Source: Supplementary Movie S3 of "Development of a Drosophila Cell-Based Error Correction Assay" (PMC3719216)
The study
The authors work in cultured Drosophila S2 cells and want an assay in which wrong kinetochore-microtubule attachments are induced with a reversible kinesin-5 inhibitor and then followed after wash out. They compare the fly kinesin-5 (Klp61F) with human kinesin-5 (Eg5) and test how cells carrying either motor respond to the inhibitor S-trityl-L-cysteine (STLC).

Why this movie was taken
It shows a live mitotic S2 cell expressing GFP-α-tubulin, which marks microtubules, including the spindle. The cell relies on its own Klp61F; no human Eg5 is mentioned for it. The matching figure legend says it was treated with MG132, used in the study to delay cells in metaphase. STLC (1 µM) was added between frames 09:00 and 10:00, so the earlier frames are before the drug. Single greyscale panel, live imaging at room temperature; 60 frames, roughly one per minute, with a printed clock (minutes:seconds) running from 00:00 to 59:19. Scale bar 10 µm.

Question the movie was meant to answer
Does adding STLC change the organisation of the spindle in a cell with fly kinesin-5, and if so, how and when?

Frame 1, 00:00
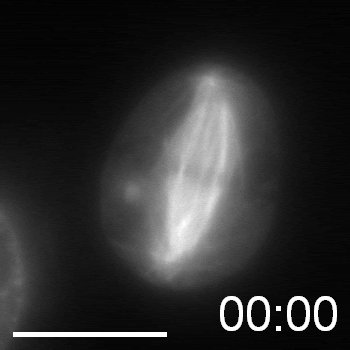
This S2 cell holds a bipolar metaphase spindle, a structure kept at steady length while its tubulin constantly turns over. GFP-α-tubulin reports the microtubules; chromosomes, kinetochores and motors are unlabelled. In spindles generally, kinesin-5 tetramers crosslink antiparallel microtubules at the midzone and slide them apart, pushing the poles outward, while inward forces, such as those from the minus-end-directed kinesin-14 Ncd in flies, oppose them. Kinetochore fibres tie the chromosomes to both poles. MG132 blocks the proteasome, so cyclin B and securin should persist and hold the cell before anaphase.

STLC will test whether this balance depends on Klp61F in a drug-sensitive way. STLC binds an allosteric pocket in human Eg5; if it also blocked Klp61F, the poles should draw together into a monopole, whereas an insensitive motor should leave the spindle bipolar.

Now, before drug, the spindle is about 12 µm long, nearly spanning the cell, with two focused poles close to the cortex. Thick bundles, probably kinetochore fibres, run from each pole toward a dimmer equatorial zone where the chromosomes presumably sit. The brighter half-spindle may simply lie nearer focus. A small separate tubulin focus in the cytoplasm could be an extra centrosome, common in S2 cells.

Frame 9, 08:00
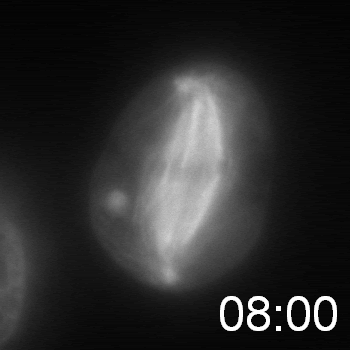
Before the drug, the cell holds its spindle in a bipolar steady state: the poles stay about 12-12.5 µm apart near opposite sides of the cortex. The dimmer equatorial zone persists and the half-spindles do not separate, so there is no sign of anaphase. That fits the MG132 hold, though eight minutes is too short to prove it.

The poles are not rigid. By 03:00 one tubulin focus, probably a centrosome, has shifted sideways from the ends of the thick fibres; it has moved about 2 µm by 06:00 and starts back by 08:00. At the other pole the fibre ends withdraw by roughly 0.5-1 µm, leaving that focus beyond them at 08:00. S2 centrosomes are known to be loosely tethered to kinetochore-fibre minus ends, so pulling on astral microtubules, perhaps by cortical dynein, could displace them while the fibres stay focused.

The half-spindles are now similarly bright, supporting focus as the cause of the earlier difference. The separate cytoplasmic focus almost vanishes at 07:00 and is bright again at 08:00, most simply by drifting through the focal plane. Such pole wandering and fibre withdrawal are baseline behaviour; a STLC effect would have to be a sustained loss of pole separation.

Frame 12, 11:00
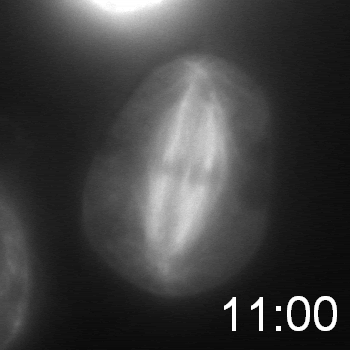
The spindle keeps its bipolar balance through STLC addition: one to two minutes into drug, the poles are about 13 µm apart, slightly farther than the 12.5 µm of 08:00, so nothing yet draws them together. Either Klp61F is still working or too little time has passed, since the drug must enter the cell and inward forces must then draw the poles together. Kinetochore fibres may also brace the spindle against early collapse.

The fibre bundles stand out better and end at a clearer equatorial gap, as expected if they terminate on aligned chromosomes. At 09:00, before drug, the fibre ends of one half-spindle splay, then converge again by 10:00, so this loosening is not a drug effect. The opposite centrosome, offset since 03:00, has moved back almost in line with its fibres, consistent with an elastic tether.

A bright neighbouring cell, absent at 10:00, lies beside this cell at 11:00, probably moved there by the solution exchange. The separate cytoplasmic tubulin focus fades from 09:00 and is nearly lost by 11:00; because this began before STLC and resembles its brief dip at 07:00, it probably left focus, though disassembly is possible.

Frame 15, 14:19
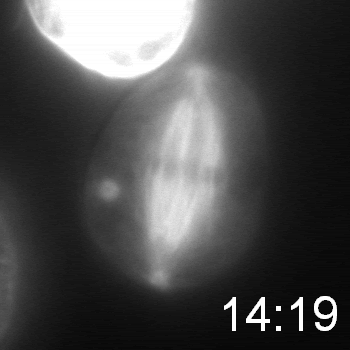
About four to five minutes into STLC, the spindle still resists collapse: its poles are about 13.5 µm apart, roughly 1 µm farther than before drug and the opposite of what motor loss predicts. Bundles from both half-spindles still meet a dim, transverse equatorial zone, where aligned chromosomes probably exclude tubulin. Outward force is evidently being maintained, which fits a working Klp61F. However, kinetochore fibres and cortical pulling could also hold the poles apart, and slow collapse is not yet excluded.

The cytoplasmic tubulin focus is back at 14:19, after being absent through 13:00. It reappears abruptly as a neighbouring cell sharpens, so the focal plane has probably shifted; this favours a persistent extra centrosome or similar body over the disassembly considered earlier.

In this plane, both polar tubulin foci sit 1-2 µm beyond the blunt ends of the thick fibres, joined to them by fainter microtubules. That matches the loose centrosome tethering seen before drug, and the focus change prevents reading it, or the slightly wider pole spacing, as a STLC response. The half-spindles have not separated, so there is still no anaphase.

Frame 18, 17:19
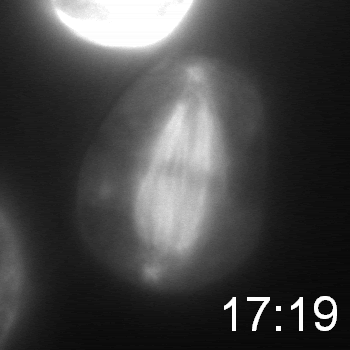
Seven to eight minutes into STLC, the cell still holds its poles apart. Their separation is about 13.5 µm, at or above the pre-drug spacing, so there is no collapse. The thick fibre array, about 9.5-10 µm long, changes little from 15:19 and keeps its dim equatorial zone without anaphase separation, but it is shorter than before drug. Because its ends had already begun to withdraw by 08:00, this is not clearly a STLC effect. Stable pole spacing strengthens the case that Klp61F still works, although kinetochore fibres bracing a weakened spindle remain a possible explanation.

The clearest change is at the pole farther from the bright neighbouring cell: its thick fibres now end in a broader, blunter front, with the centrosome offset to one side. The fibres there are probably less tightly gathered by minus-end focusing motors such as Ncd and dynein. Similar splaying occurred before drug, so it cannot be assigned to STLC.

The extra cytoplasmic tubulin focus fades gradually without moving much, most simply by leaving focus again, though loss of microtubules from it is possible.

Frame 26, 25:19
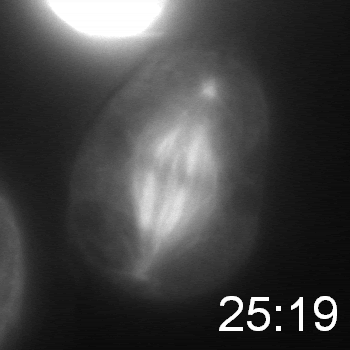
About 8 to 16 minutes into STLC, the cell keeps its centrosomes about 12.5-13.5 µm apart while the fibre array between them looks shorter, so no monopole forms. The thick, probably kinetochore-fibre array held about 9.5-10 µm through 20:19 and reaches about 8 µm by 25:19. The loss is lopsided: the fibre ends nearer the bright neighbour withdraw by about 1 µm, those at the farther pole by only about 0.4 µm.

At the farther pole, the fibres have regathered, so the splaying was transient, and a thin microtubule bundle now bridges the gap to the centrosome. Cortical pulling probably holds the centrosomes out, which makes their separation alone a poor test of Klp61F.

Weaker outward sliding by Klp61F, with continued minus-end disassembly, might be expected to shorten both half-spindles alike. One-sided shortening, with the cytoplasmic tubulin body out of view from about 20:19, fits better with a tilted spindle leaving focus at one end. However, the centrosome at that end moves inward by about 1 µm and brightens, so real shortening there is not excluded. The narrow equatorial gaps have not widened, arguing against anaphase.

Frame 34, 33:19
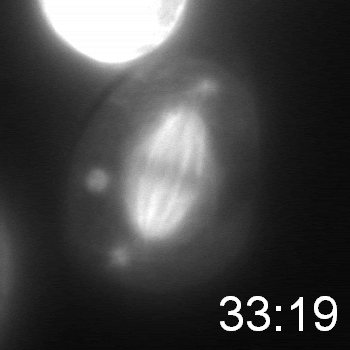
About 16 to 24 minutes into STLC, the cell still maintains a bipolar spindle, with centrosomes about 12.5-13 µm apart, so inward forces have not drawn it into a monopole. The thick fibre array lengthens abruptly to about 9 µm at 27:19-28:19, exactly as the cytoplasmic tubulin body reappears, and stays near 9 µm at 33:19. So fast a recovery is hard to explain by renewed sliding, and most of the apparent shortening was probably focus or tilt rather than weakened Klp61F.

The centrosome farther from the bright neighbour swings sideways by 1-2 µm, mostly by 30:19, while the fibre ends stay gathered. Its microtubule bridge becomes fainter, which fits a loose tether under uneven cortical pulling, as before drug. Both centrosomes now lie about 2 µm beyond the fibres.

The fibres still meet at a narrow equatorial zone without anaphase separation. Persistent bipolarity favours STLC-insensitive Klp61F, though the kinetochore fibres could still be bracing the spindle.

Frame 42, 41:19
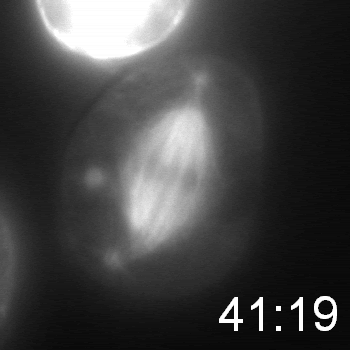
About 24 to 32 minutes into STLC, the cell keeps opposing its inward forces and shows no net collapse. Its centrosomes move slightly apart, to about 13.5 µm near 37:19, then settle at about 13 µm, no closer than before drug. The thick fibre array is now about 9-9.5 µm long, so there is no progressive shortening of the kind failing Klp61F sliding should produce.

The centrosomes also reconnect more visibly: from 34:19 to 36:19 a thin microtubule bridge sharpens at the pole farther from the bright neighbour, and a similar link appears at the other pole. Partial re-tethering by minus-end motors is plausible, but the dimming of the cytoplasmic tubulin body at 37:19 signals a focus shift that could also reveal these links. Fibre ends at the farther pole loosen mildly, as before drug.

Dark patches in the equatorial zone probably mark aligned chromosomes excluding tubulin; without anaphase separation, the arrest holds. Sustained bipolarity favours drug-insensitive Klp61F, although kinetochore-fibre bracing remains untested.

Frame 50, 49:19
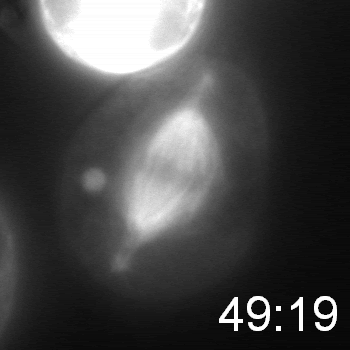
About 32 to 40 minutes into STLC, the cell still keeps its inward and outward spindle forces in balance. Its centrosomes sit about 13-13.5 µm apart, at or slightly above the pre-drug spacing, and no monopole forms. The fibre array holds near 9 µm throughout, including 49:19. Such constant length in fibres that should keep turning over suggests that growth and minus-end loss are matched, with no sign of failing Klp61F sliding.

Both centrosomes remain about 2 µm beyond the thick fibres, joined by visible microtubule bridges. At the pole farther from the bright neighbour, the fibres taper toward the centrosome by 42:19-44:19, then end bluntly again by 46:19 with the link persisting. This is probably the same variable minus-end gathering seen before drug.

The cytoplasmic tubulin body stays a round disc of roughly 1.5 µm and brightens at 48:19 without changing size, so it remains intact. The equatorial zone has not widened, so anaphase remains blocked, as MG132 predicts. Prolonged bipolarity makes slow STLC entry a weaker explanation and favours insensitive Klp61F, but the movie cannot exclude kinetochore-fibre bracing.

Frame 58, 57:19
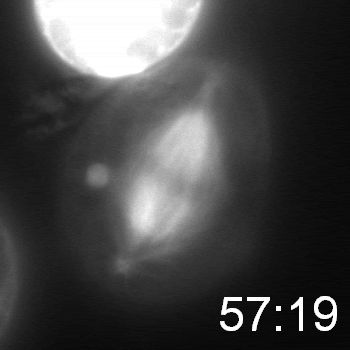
About 40 to 48 minutes into STLC, the cell still balances its spindle forces without collapsing. The centrosomes remain about 12.5-13 µm apart, although the one beside the bright neighbour is faint from 51:19 to 53:19, and the fibre array stays near 9 µm throughout.

At the pole farther from the bright neighbour, the fibres lose their taper by 52:19 and end in a broad, blunt front through 56:19, while a bridge still reaches the centrosome. By 57:19 faint microtubules fan from that centrosome along the front, so several links probably tether it. Minus-end gathering is again variable, as before drug.

One bundle is brighter at 57:19, but the equatorial gap is no wider or deeper than earlier in the interval and the poleward ends have not moved apart, so chromosomes show no sign of entering anaphase. Bipolarity well beyond half an hour in drug favours STLC-insensitive Klp61F, though a control showing the drug's activity on Eg5 is needed.

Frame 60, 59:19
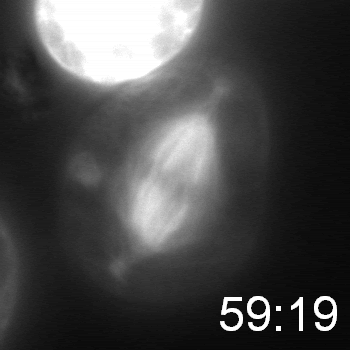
At the end, about 50 minutes into STLC, the cell still has a bipolar metaphase-like spindle. Its centrosomes are about 13-13.5 µm apart and its thick fibre array is about 9 µm long, both within their range since about 28:19.

At the pole farther from the bright neighbour, the fibres regather by 58:19 from a blunt front into a rounded taper. The faint fan gives way to a short bridge to the centrosome, so minus-end gathering and tethering remain active. The cytoplasmic tubulin body abruptly spreads at 58:19 from a compact disc into a dimmer, elongated patch of over one and a half times the area. Its total signal is little changed and the spindle fibres look no less sharp, so it may be loosening, although local defocus is possible.

The equatorial gap does not widen, and dark patches, probably chromosomes, remain there, so anaphase stays blocked.

This cell therefore shows no spindle collapse after STLC. Its fibres are shorter than at the start, but they began withdrawing before drug. In the study's companion movie S6 the same dose folds an Eg5-driven spindle lacking Klp61F into a monopole within about six minutes. Together this favours drug-insensitive Klp61F, with kinetochore-fibre bracing now the less likely explanation.

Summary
The S2 spindle is a steady state: kinesin-5 is thought to push the poles apart, other motors and minus-end disassembly to pull them inward, and kinetochore fibres to link chromosomes to both poles. GFP-α-tubulin shows only the microtubules.

Before STLC (00:00-09:00), the cell held a bipolar spindle with poles about 12-12.5 µm apart, while centrosomes shifted and fibre ends splayed and regathered. After STLC (between 09:00 and 10:00), centrosome spacing did not fall: it was about 13-13.5 µm by 11:00-20:19 and stayed between about 12 and 14 µm until 59:19. The thick fibre array shortened gradually, from about 12 µm at the start to about 11 µm by 10:00 and 9.5-10 µm by 20:19. It looked shorter still near 25:19 (about 8 µm), mainly in one half-spindle, but recovered abruptly at 27:19, so focus or tilt probably contributed. From 28:19 it held steady at about 9 µm.

Both centrosomes ended about 2 µm beyond the fibres, joined at times by thin microtubule bridges, suggesting elastic tethering. The half-spindles never separated over 59 minutes, longer than the 30-40 minutes S2 spindles usually hold before elongating [PMC3080273], consistent with MG132 blocking anaphase.

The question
No: STLC did not visibly collapse this spindle. The cell is bipolar before drug (00:00) and remains so at 14:19, 25:19, 49:19 and 59:19, about 50 minutes into treatment. Splaying, centrosome offset and the start of fibre shortening all precede the drug. The array does end lastingly shorter, but with no step at drug addition, so a small STLC contribution to it cannot be excluded.

The movie answers clearly for gross organisation in this one cell, but only partly for mechanism, since kinetochore fibres might hold up a spindle whose motor is inhibited. In human cells, long-lived kinetochore microtubules do help spindles survive Eg5 inhibition, with help from a second motor, Kif15 [PMC4900577]. The companion movies narrow this. In S6, 1 µM STLC collapses a bipolar spindle that carries Eg5 without Klp61F within about six minutes, so the dose is active and fibres did not brace that S2 spindle. In S4, the same dose lowers Eg5 on a spindle that stays bipolar. Klp61F is also only weakly affected by monastrol, a drug for the same kinesin-5 pocket [PMC1448180]. Drug-insensitive Klp61F is therefore the best reading; more Klp61F cells and a direct motor assay with STLC would settle it.

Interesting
1. The centrosomes separate from the fibre ends: they sit close at 00:00 but lie well beyond both ends at 49:19 and 59:19. Fibre shortening accounts for most of the gap, because the centrosomes hardly move apart. Minus-end disassembly during arrest may shorten the fibres while cortical dynein holds the centrosomes out. I am fairly sure of the gap, unsure of the cause. Compare MG132 with and without STLC, using centrosome markers and depletion of Klp10A, dynein or Ncd.

2. The line joining the centrosomes turns by roughly 15-20° between 00:00 and 59:19, but not steadily: it swings about 10° the other way by 06:00, then turns back and beyond by about 30:19 and holds. Uneven cortical pulling could turn it, but the cytoplasmic body shifts around the cell in the same sense, by a smaller angle, so the whole cell may be partly rotating. I am moderately sure of the turn. Cortical landmarks with three-dimensional imaging would separate these, then depletion of Mud or dynein would test pulling.

3. The cytoplasmic tubulin body shows no obvious aster and is a round disc of about 1.5 µm whenever it is in focus, until it spreads into a dimmer patch at 58:19 while keeping a similar total signal. It could be an inactive extra centrosome or a tubulin-rich inclusion; defocus makes its size uncertain, so my confidence is low. Label γ-tubulin, Cnn and centrioles, and photobleach the body to test tubulin exchange.

